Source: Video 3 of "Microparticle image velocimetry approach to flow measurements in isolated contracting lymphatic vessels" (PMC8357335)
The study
The authors build a pulsed-LED particle-imaging system to measure fluid velocity in lymphatic vessels isolated from rats, cannulated at both ends in a bath of albumin-enriched physiological solution at 36 to 38°C.

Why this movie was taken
It shows the region of a valve in a mesenteric lymphatic vessel. The fluid is seeded with non-fluorescent 1 µm polystyrene particles. There is no stain: grey levels are scattered light, typically from a fibre-optic guide above the vessel at about 45 degrees, with a 20x objective. The outflow reservoir is 0.5 cm H2O higher than the inflow (positive, adverse gradient); translumenal pressure is 2 cm H2O. Single panel, recorded at 500 frames per second with pulsed light. Many frames in the file are repeats. No clock or scale bar is printed; the camera calibration was 0.573 µm per pixel, but whether the movie was rescaled is not stated. The inflow side is not labelled.

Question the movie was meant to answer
How do the particles, the vessel wall and the valve region behave over time under this pressure condition?

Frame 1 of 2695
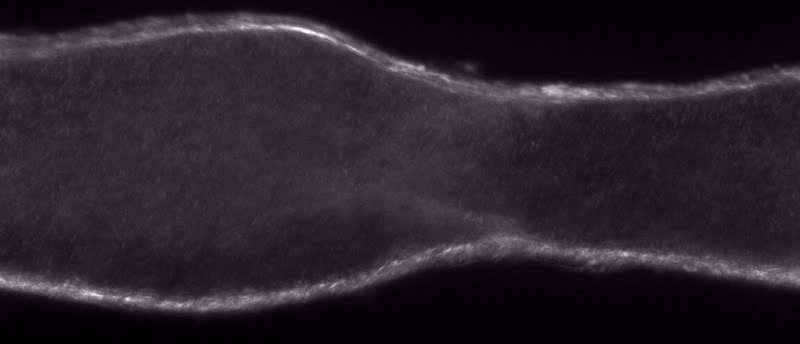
This is a collecting lymphatic from the rat mesentery, a vessel that is both pipe and pump. Lymphatic muscle cells in its thin wall contract rhythmically, while endothelial leaflets inside act as one-way valves, so each squeeze moves lymph onward and each relaxation refills the segment without losing it backward. Here the outflow is held 0.5 cm H2O above the inflow, so fluid tends to run backward unless the valve shuts or contraction overcomes the load. The experiment asks how wall, valve and fluid share that work.

The valve appears to sit at the waist, where a faint oblique band leaves one wall and reaches into the wide bulge, as a leaflet would. In lymphatics generally, leaflets point downstream into a sinus, so the bulge is probably the outflow side and the narrower segment the inflow side; particle motion can test this.

The vessel is pressurised and well distended, with smooth, bowed walls, which suits a relaxed, filling phase, though one frame cannot separate that from partial contraction. The leaflet tips are not resolved, so I cannot say whether the valve is open or closed. Fine speckle shows the lumen is seeded with particles, but flow direction and speed need later frames.

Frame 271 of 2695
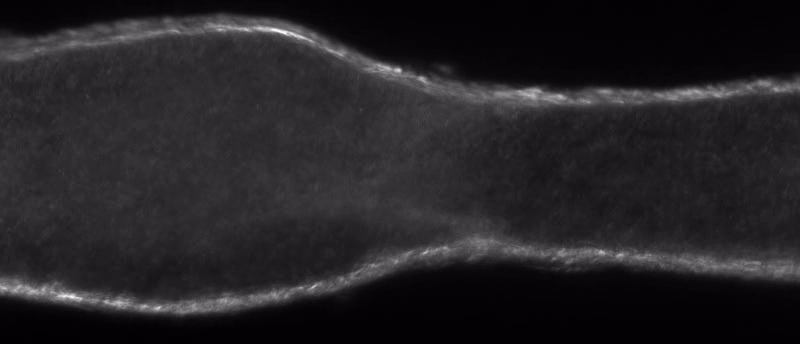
The vessel rests, then begins a contraction, led in this view by the narrower segment beyond the waist. For the first half the walls hold still while particles mostly drift slowly from the narrower segment through the waist into the bulge, fastest between the leaflet bands. That is the direction a valve pointing into a sinus should pass, so the narrower segment is the inflow side and the leaflets rest apart.

The wall then slides lengthwise toward the bulge, fastest about three-quarters of the way through the interval and nearly stopping by its end. Muscle out of view on the bulge side may be pulling first, since translation alone would not narrow the vessel. Meanwhile both walls of the narrower segment draw inward at its far end, by about seven per cent, and the mid-bulge keeps its width. In collecting lymphatics generally, an action potential opens calcium channels and spreads between coupled muscle cells, so one segment can shorten first.

Near the end the particles reverse and run from the bulge back into the narrower segment. The valve is therefore still open and backflow has begun, probably because rising pressure on the bulge side adds to the adverse load while the narrower segment's squeeze sends its own fluid out of its far end.

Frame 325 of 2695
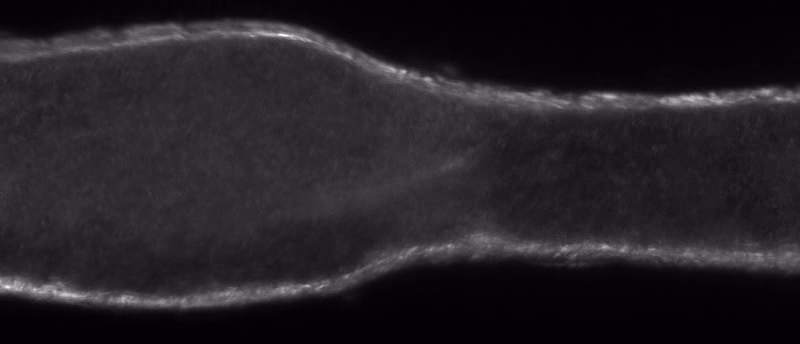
The contraction spreads to include the bulge, and backflow through the still-open valve surges and starts to shut it. The narrower segment keeps tightening, by about eight per cent at its far end, and the bulge, which had held its width, now loses about four per cent. This fits excitation passing between coupled lymphatic muscle cells, with the narrower segment still ahead. The wall's lengthwise slide has reversed and now runs toward the narrower segment.

Particles on both sides move from the bulge toward the narrower segment, much faster than the wall. In the narrower segment they reach ten or more times the resting drift, because its own squeeze adds to what returns through the valve.

Late in the interval the leaflet band near one wall fades and an oblique band appears across the middle of the throat. It is probably a leaflet being swept across by this backflow. Models of lymphatic valves, which rest partly open, predict just this: some backflow must pass before the leaflets can close (PMC10044971). The orifice itself is not resolved.

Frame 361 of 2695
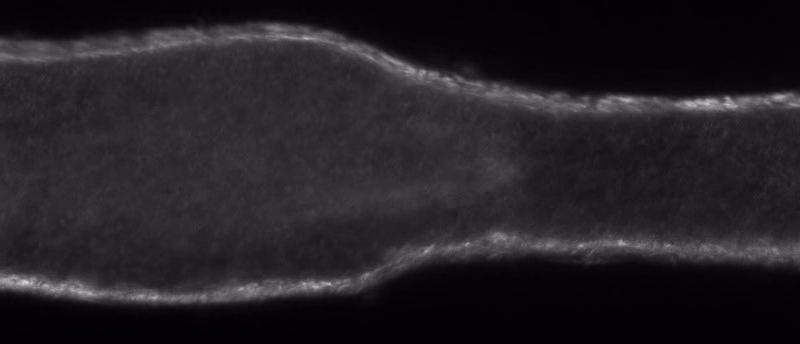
The valve shuts under backflow while muscle on both sides keeps contracting. The oblique band in the throat advances toward the narrower segment and becomes a rounded front bowed into it, as flexible leaflets bow away from higher pressure. Early in the interval the front outruns the wall; afterward it travels largely with the wall, which keeps sliding toward the narrower segment.

The particles report the seal. At the start, fluid in the bulge still streams back toward the valve faster than the wall moves. By about the middle of the interval it moves no faster than the wall carrying it, so backflow across the valve has practically stopped. In the narrower segment fluid keeps running away from the valve, though it slows by roughly half or more, because that segment is still squeezing its own contents out of its far end. Both segments continue to narrow, so pressure behind the closed leaflets is probably rising. Leaflet contact is not resolved directly; closure is inferred from the leaflet shape together with the end of flow on the bulge side.

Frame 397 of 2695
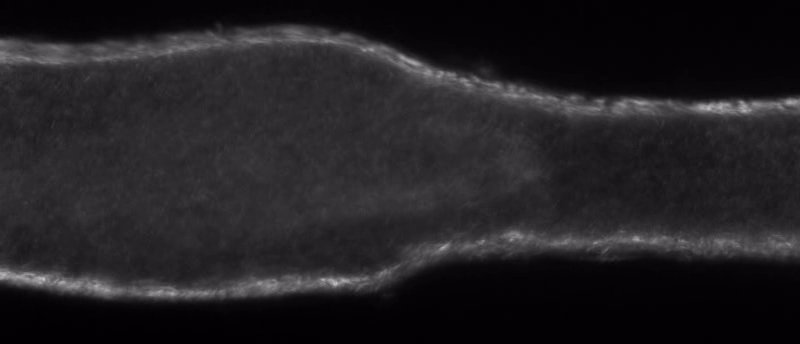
With the valve shut, the two sides now pump apart. Lymphatic muscle is still shortening in both: the bulge loses about four per cent of its width and the narrower segment up to six or seven. Particles in the bulge turn round and begin to move away from the valve toward the bulge's far end, which is forward ejection. Particles in the narrower segment still run the other way, out of its far end, more slowly than before.

Fluid leaving the valve in opposite directions is what closed leaflets should produce, and near the front the fluid is almost carried along with the wall. The rounded front in the throat also travels nearly in step with the wall, so the leaflets are held rather than swinging, probably kept taut by higher pressure in the bulge. The wall's slide toward the narrower segment goes on but is slowing, as axial pull from the two sides comes nearer to balance. The narrower segment's own output goes backward, so with this valve shut its squeeze does not help to move fluid forward past it.

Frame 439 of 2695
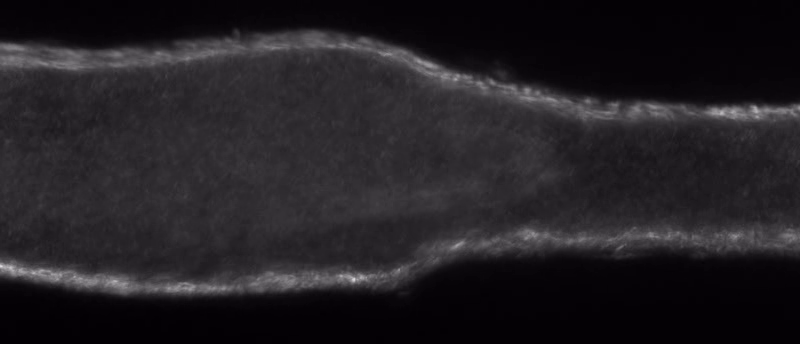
The lymphatic muscle keeps shortening on both sides of the closed valve, and the inward squeeze is now plain along the bulge as well as the narrower segment. The bulge's far end tightens too, with both walls moving in, so its contour forms a clearer shoulder. Some of that reshaping is the wall sliding past, but the loss of width shows local muscle is active. The change is gradual, as in continuing systole, with no relaxation yet.

The displaced fluid leaves by both far ends. Particles in the bulge run forward, away from the valve, a little faster than before, while those in the narrower segment run backward and slow down. On each side the motion is greatest far from the valve and falls to the speed of the wall beside it, the pattern of a tube being squeezed against a blind end. That supports a good seal.

The throat front keeps pace with the waist as the vessel slides, ever more slowly, toward the narrower segment. It also tapers from a blunt curve to a more pointed wedge, probably because the narrowing throat crowds the leaflets together or draws their edges taut.

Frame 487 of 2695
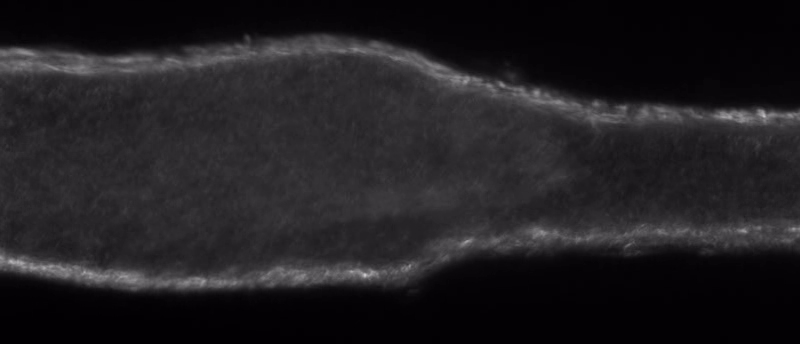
The lymphatic muscle keeps up a slow, sustained squeeze against a closed valve. The bulge and the narrower segment each lose about four to six per cent of their width, with both walls drawing inward and no relaxation. The vessel's slide toward the narrower segment fades almost to a halt by the end, so axial pulls from the two sides are coming into balance while the radial squeeze goes on.

Forward ejection from the bulge is still building slightly: its particles run away from the valve toward the far end. Fluid in the narrower segment still leaves backward through its own far end, but more slowly, as that segment's contraction slackens. Beside the leaflets the fluid hardly moves relative to the wall, so there is no sign of leakage across the valve.

The throat front moves with the adjacent wall and its wedge tip becomes less distinct. The leaflets are therefore probably being carried and crowded rather than swinging, held shut by the pressure that the contracting bulge puts behind them.

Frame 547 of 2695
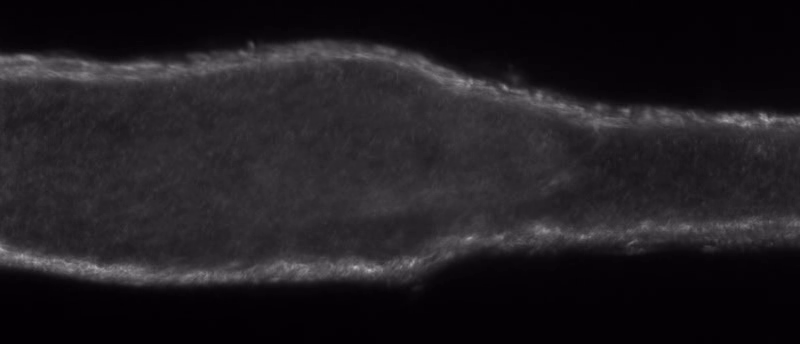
The lymphatic muscle is still in systole, now almost purely as a radial squeeze. Both walls keep drawing inward gradually, and the loss is shared: mid-bulge, the bulge's far end and the narrower segment each give up about five per cent of their width. The slide toward the narrower segment has stopped and is just starting to reverse, so the axial pulls from the two sides are near balance.

Forward ejection from the bulge reaches its peak here. Particles run steadily away from the valve toward the far end, while those in the narrower segment still creep backward out of their own far end, more slowly than before. The bulge therefore delivers its output downstream while the leaflets prevent it from returning.

The valve front stays almost fixed beside the waist, and the fluid next to it hardly moves, so the leaflets hold against whatever pressure the bulge is generating. A darker strip still runs along one wall into the bulge and is probably the sinus pocket behind a leaflet. The leaflet contact line itself is not resolved; the lack of flow beside it is the evidence for the seal.

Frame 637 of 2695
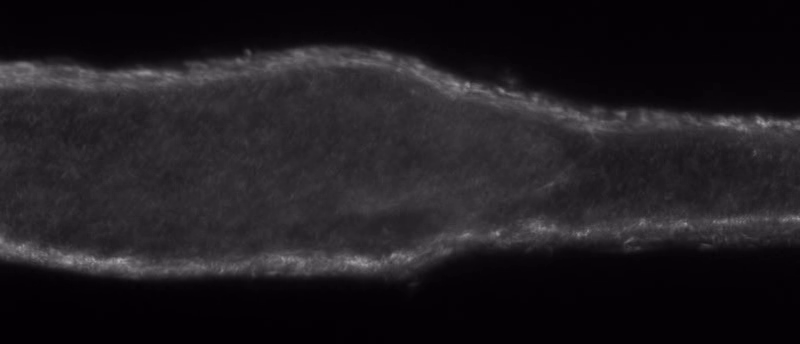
The lymphatic muscle is nearing the end of its squeeze: both walls still creep inward, but more slowly than before. The bulge and its far end each lose roughly six per cent of their width over this longer interval and the narrower segment about three to five. The lengthwise motion is now a very slow creep back toward the bulge. There is no relaxation yet.

Forward ejection from the bulge passes its peak and begins to decline, while the backward outflow from the narrower segment dwindles toward nothing. Both changes follow from walls that are moving in more slowly, and fluid beside the leaflets still hardly moves relative to the wall.

The valve stays at the waist while its curved front becomes crisper, now a fine oblique line from one wall into the throat. The narrowing vessel may have drawn this tissue taut or simply brought it into focus. The line could be a leaflet's curved base insertion rather than its free edge; in lymphatic valves generally that curve points upstream, which agrees with the narrower segment being the inflow side.

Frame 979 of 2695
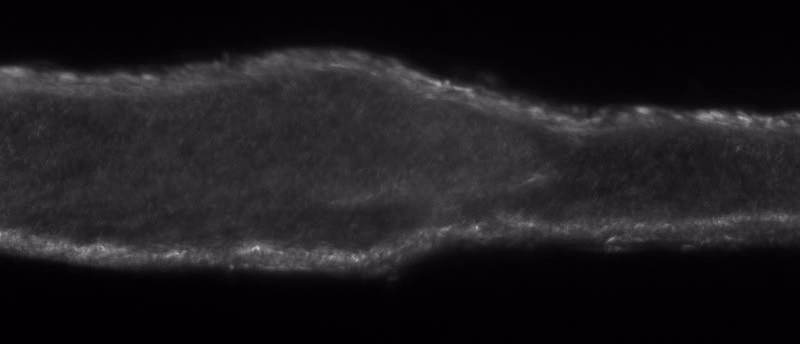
The lymphatic muscle passes from squeezing to holding, and the narrower segment is the first to relax. The bulge and its far end lose only another five per cent or so of width, mostly early, then hold. The narrower segment reaches its smallest size before the middle of the interval and then widens by about four per cent over most of its length, with a clearer notch at the waist. It contracted first here, so it may also relax first as calcium falls in its muscle.

The flow turns with it. Forward ejection from the bulge dies away to almost nothing. In the narrower segment the last backward creep stops and reverses, and by the end particles move slowly toward the valve, slower near the leaflets than farther off. That segment is therefore refilling from its own far end, against leaflets that are still shut.

The wall also creeps back toward the bulge, faster at the end, probably because axial pull from the narrower side is fading. The valve front travels with the wall and keeps its wedge shape, with no sign of opening.

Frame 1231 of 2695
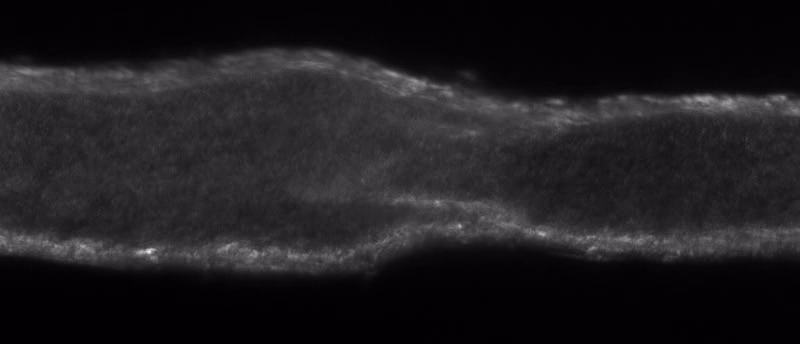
The narrower segment relaxes and the valve opens, letting forward flow begin. Both walls of that segment move outward, by about a fifth over much of its length, while the bulge's far end keeps its width and the mid-bulge gains only about five per cent, late. The vessel also slides modestly toward the bulge.

For most of the interval the leaflets are carried along and stay shut. Particles in the narrower segment move toward them and slow near them, as in a blind-ended tube refilling from its far end, while fluid in the bulge barely moves relative to the wall. One leaflet edge sharpens into an oblique line across the throat. Late in the interval that line breaks up and the leaflets swing apart toward opposite walls, quickly compared with any wall movement, leaving an open funnel from the waist into the bulge.

Flow responds at once: particles on both sides speed up several-fold, all running from the narrower segment into the bulge. Pressure below the valve must now exceed that above it. Falling muscle tone beyond the valve probably lowered the pressure there; rat mesenteric lymphatics have been shown to open their inlet valves by such suction after a contraction (PMC5608746).

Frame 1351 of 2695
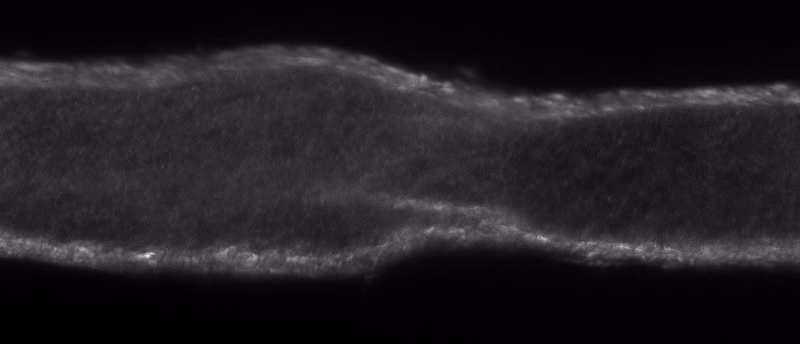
The vessel is filling forward through the open valve as the narrower segment goes on relaxing and the bulge starts to follow. Both walls of the narrower segment move outward steadily, adding six to twelve per cent to its width, most toward its far end. The bulge gains about four per cent and the waist opens with them. Relaxation therefore runs in the order in which contraction began, probably as calcium falls in the muscle of one segment after the other. The earlier slide toward the bulge has essentially stopped.

Particles run from the narrower segment through the valve into the bulge, and roughly double their speed over the interval. They continue past the bulge out of view, so the fluid serves more than local refilling; vessel farther downstream is probably relaxing and drawing it on.

The leaflet near one wall keeps its place, reaching from the waist into the bulge with a darker pocket behind it, while the band near the opposite wall fades. The valve shows no further swing, as expected for leaflets held apart by forward flow.

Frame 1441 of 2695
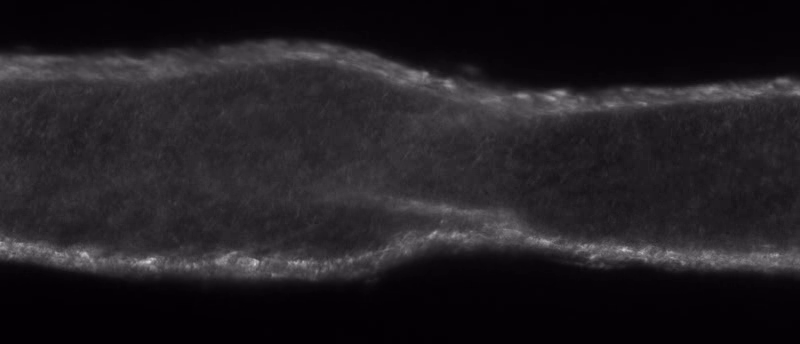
The muscle on both sides of the valve is now relaxing together. The bulge, which had lagged, widens by about five per cent, and the narrower segment by about three, or six at its far end, as both walls move outward steadily. The waist opens by only about three or four per cent. With almost no lengthwise slide, this is radial early-diastolic filling, as pressure in the lumen re-expands the softening wall.

Forward flow through the valve is still quickening. Particles stream from the narrower segment into the bulge and on toward its far end, by the end about a quarter faster than at the start. The fluid moves faster in the narrower segment than in the wide bulge, as it must when the same stream passes through a smaller cross-section.

The leaflet near one wall stays anchored at the waist and reaches into the bulge as before, with its darker pocket behind it, so the valve simply stays open. The outflow reservoir stands higher than the inflow, so this stream probably depends on suction from relaxing vessel downstream rather than on the reservoirs, though pressure beside the valve is not measured here.

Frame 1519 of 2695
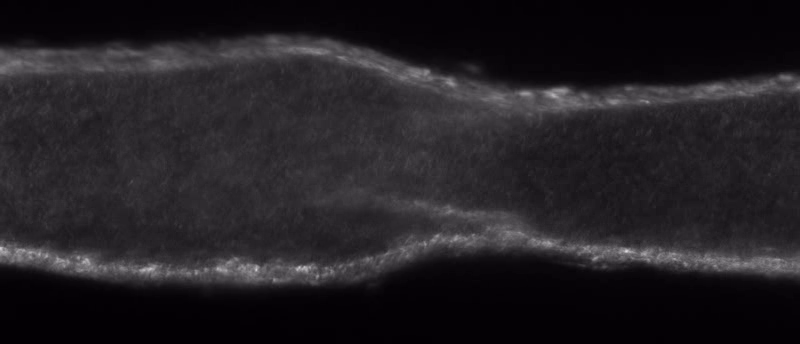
The lymphatic muscle keeps relaxing, but the work of refilling has shifted to the bulge. The bulge and its far end gain roughly another five to six per cent in width, while the narrower segment adds only one or two, or about four at its far end. The narrower segment, first to relax, is already slowing as the later side catches up. Wall landmarks hardly shift lengthwise, so this is nearly pure radial expansion, probably as lumen pressure distends muscle that is losing tone.

Forward flow through the valve approaches its maximum. Particles run from the narrower segment through the throat into the bulge and out of its far end, tens of times faster than the resting drift. Much more fluid passes through than the bulge's own widening can hold, so vessel farther downstream must be taking up the rest.

The leaflet stays anchored at the waist and barely moves while the bulge wall draws away from it, enlarging the dark sinus pocket behind. That gain comes from the wall; the valve remains open.

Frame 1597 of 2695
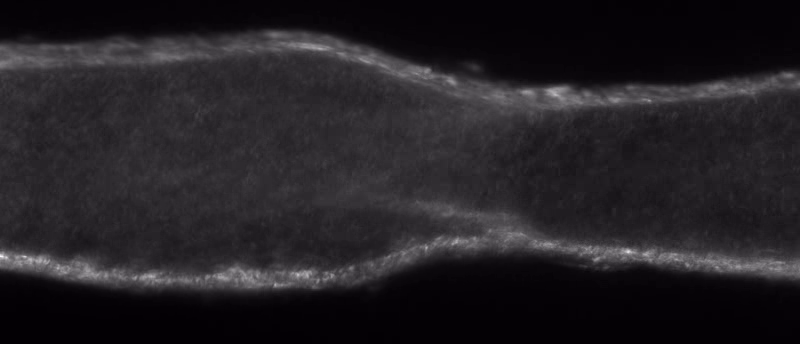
The lymphatic muscle of the bulge is still losing tone, and forward filling runs at its fastest. The bulge gains another four or five per cent in width as both walls ease outward, while the narrower segment adds only about one per cent, or two at its far end, and is close to its plateau. Lumen pressure is probably distending a wall whose passive elastic fibres are taking up more of the load, first in the segment that relaxed first. Wall landmarks stay in place lengthwise.

Particles stream from the narrower segment through the valve into the bulge at a speed that peaks in this interval and then just begins to ease. The peak comes well after the valve opened, so the driving pressure difference is kept up by continued relaxation beyond the valve, in the bulge and probably farther downstream.

The leaflet keeps its anchorage and its reach into the bulge while the sinus wall moves slightly away from it. Faint oblique texture in the throat comes and goes and is not a reliable leaflet movement; particles there move too fast to be followed from one image to the next.

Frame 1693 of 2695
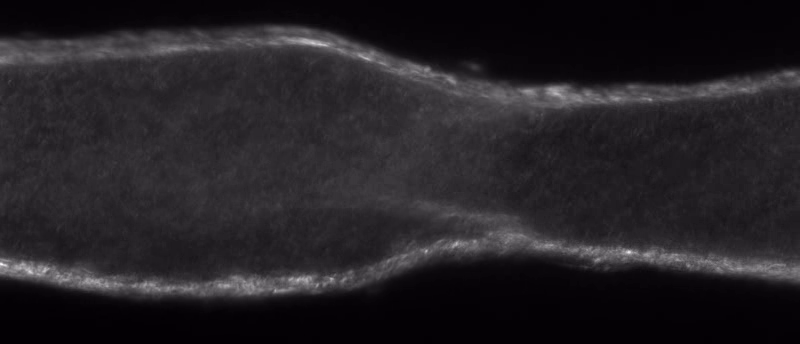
The bulge is still relaxing while the narrower segment has almost finished. The bulge gains about five per cent in width over a somewhat longer interval than last time, with both walls easing outward and almost no lengthwise slide; the narrower segment gains about one per cent or less. This is the expected lag of the side that began relaxing later. The bulge's slowing rate probably means that residual muscle tone is running down while collagen and elastic fibres carry more of the lumen pressure, though these frames cannot separate the two.

Forward flow through the valve is past its peak. Particles still run quickly from the narrower segment into the bulge and on downstream, but they slow by about a quarter, as the relaxation that draws them loses pace.

The leaflet keeps its anchorage at the barely widening waist and its reach into the bulge, while the sinus wall moves away and leaves a deeper dark pocket behind it. The valve stays open and passive, without any swing of its own.

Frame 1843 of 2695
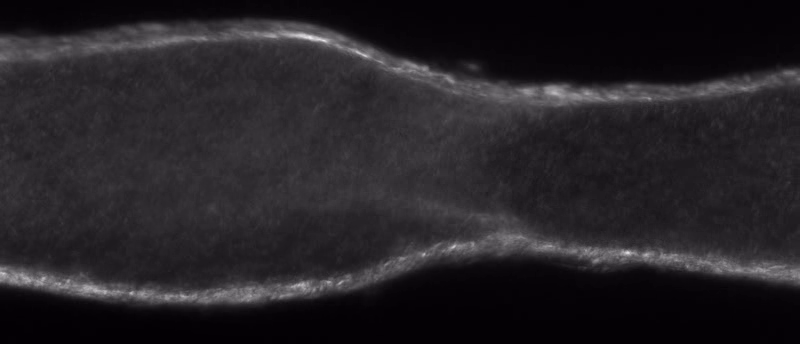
The narrower segment is probably close to its resting tone, and widening is now mostly confined to the bulge. The bulge gains roughly another five per cent in width as both walls ease outward, but this takes about half again as long as the previous similar gain. The narrower segment adds less than one per cent near the valve and the waist almost nothing. The segment that relaxed first is thus the first to reach a plateau, while the sinus side finishes later. Its wall may also be more distensible, which these frames cannot separate from timing.

The added fluid comes through the valve: particles run from the narrower segment into the bulge throughout. Their speed falls by more than half over the interval, in step with the slowing of the walls, so the early rush of filling is ending.

The leaflet stays anchored at the waist and still reaches into the bulge, though its inner part is fainter, probably from focus, and the dark pocket behind it deepens as the sinus wall withdraws. The valve shows no swing toward closure as forward flow fades.

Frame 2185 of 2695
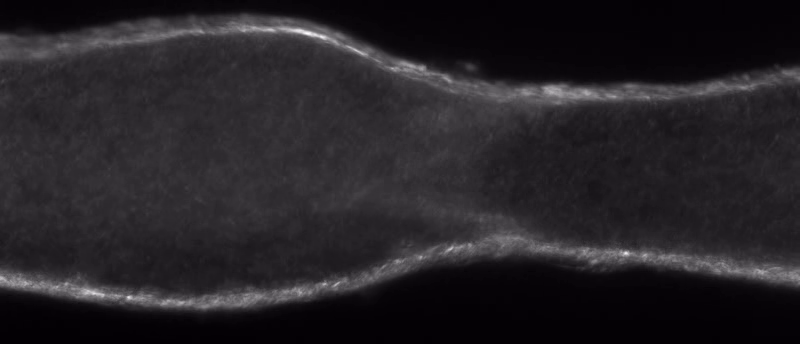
The lymphatic muscle has probably almost finished relaxing, and the vessel is settling into late-diastolic rest. The bulge gains only about three or four per cent in width, over more than twice the time the previous similar gain took. Most of it comes in the first two-thirds of the interval, then the walls nearly stop. The narrower segment and waist hardly change and there is almost no lengthwise slide. Diameter therefore approaches a plateau on both sides of the valve, as expected when wall tension, now probably mostly passive, balances lumen pressure. No new contraction has begun.

Forward flow fades with it. Particles still pass from the narrower segment through the throat into the bulge, gathering speed between the leaflets and spreading beyond them, but they slow severalfold to a gentle drift. The direction never reverses, so the adverse reservoir difference does not drive fluid back through this valve as filling ends.

The leaflet keeps its anchorage and reach, with the dark sinus pocket behind it. Oblique streaks in the throat sharpen and fade without lasting displacement, so they show no swing; the leaflets rest apart.

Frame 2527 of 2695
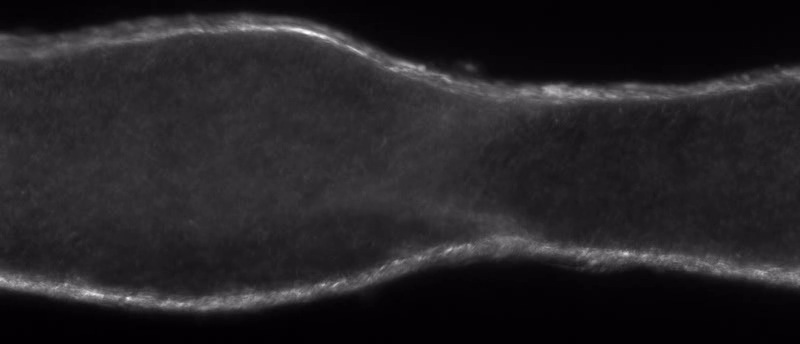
The vessel is now in late-diastolic rest. Muscle tone is probably near its minimum, and the wall, now mostly passive, balances lumen pressure. The bulge gains only about one per cent in width as its walls ease outward very slowly, while the waist and narrower segment hold their size and wall landmarks keep their lengthwise positions. This slow residual widening probably reflects the last loss of tone or viscoelastic creep of the wall's elastic and collagen fibres. No new contraction has begun.

The fluid is not at rest. Particles drift slowly from the narrower segment into the bulge while the wall stands still, converging on the throat and moving fastest between the leaflet bands. The valve is therefore open, and what passes it is a trickle forward, not a leak backward. Since the outflow reservoir stands higher, something downstream must be balancing or holding that load, perhaps another closed valve beyond the view together with the last expansion of the vessel before it.

The leaflet stays anchored at the waist and reaches into the bulge, with the dark sinus pocket behind it. Its inner edge varies in clarity without a sustained swing.

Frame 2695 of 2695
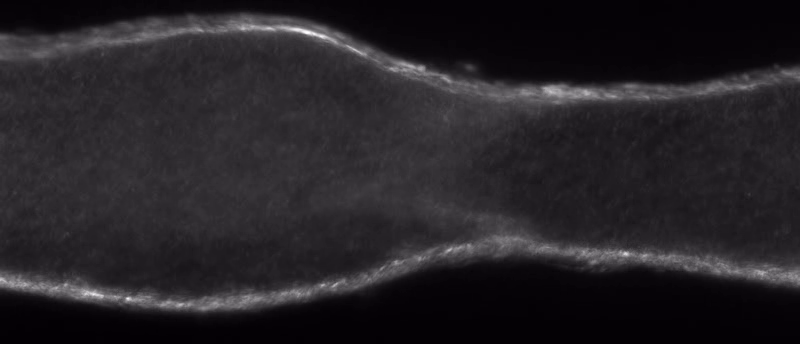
The vessel stays in diastolic rest to the end of the movie. Wall landmarks, the waist and both segments keep their size and place, so even the slow residual widening of the bulge has essentially stopped. Lumen pressure and wall tension are therefore close to balance, with muscle tone probably near its minimum.

The leaflet remains anchored at the waist and reaches into the bulge; its inner edge only varies in clarity. Particles still drift slowly from the narrower segment through the open throat into the bulge, at about the speed seen before the contraction, so diameter and flow have both returned to their starting state. Random drift alone would not give both sides the same direction. With the walls no longer moving, this trickle must be passing on downstream.

The movie ends before a second contraction, so it shows one squeeze, its relaxation and a rest of unknown length.

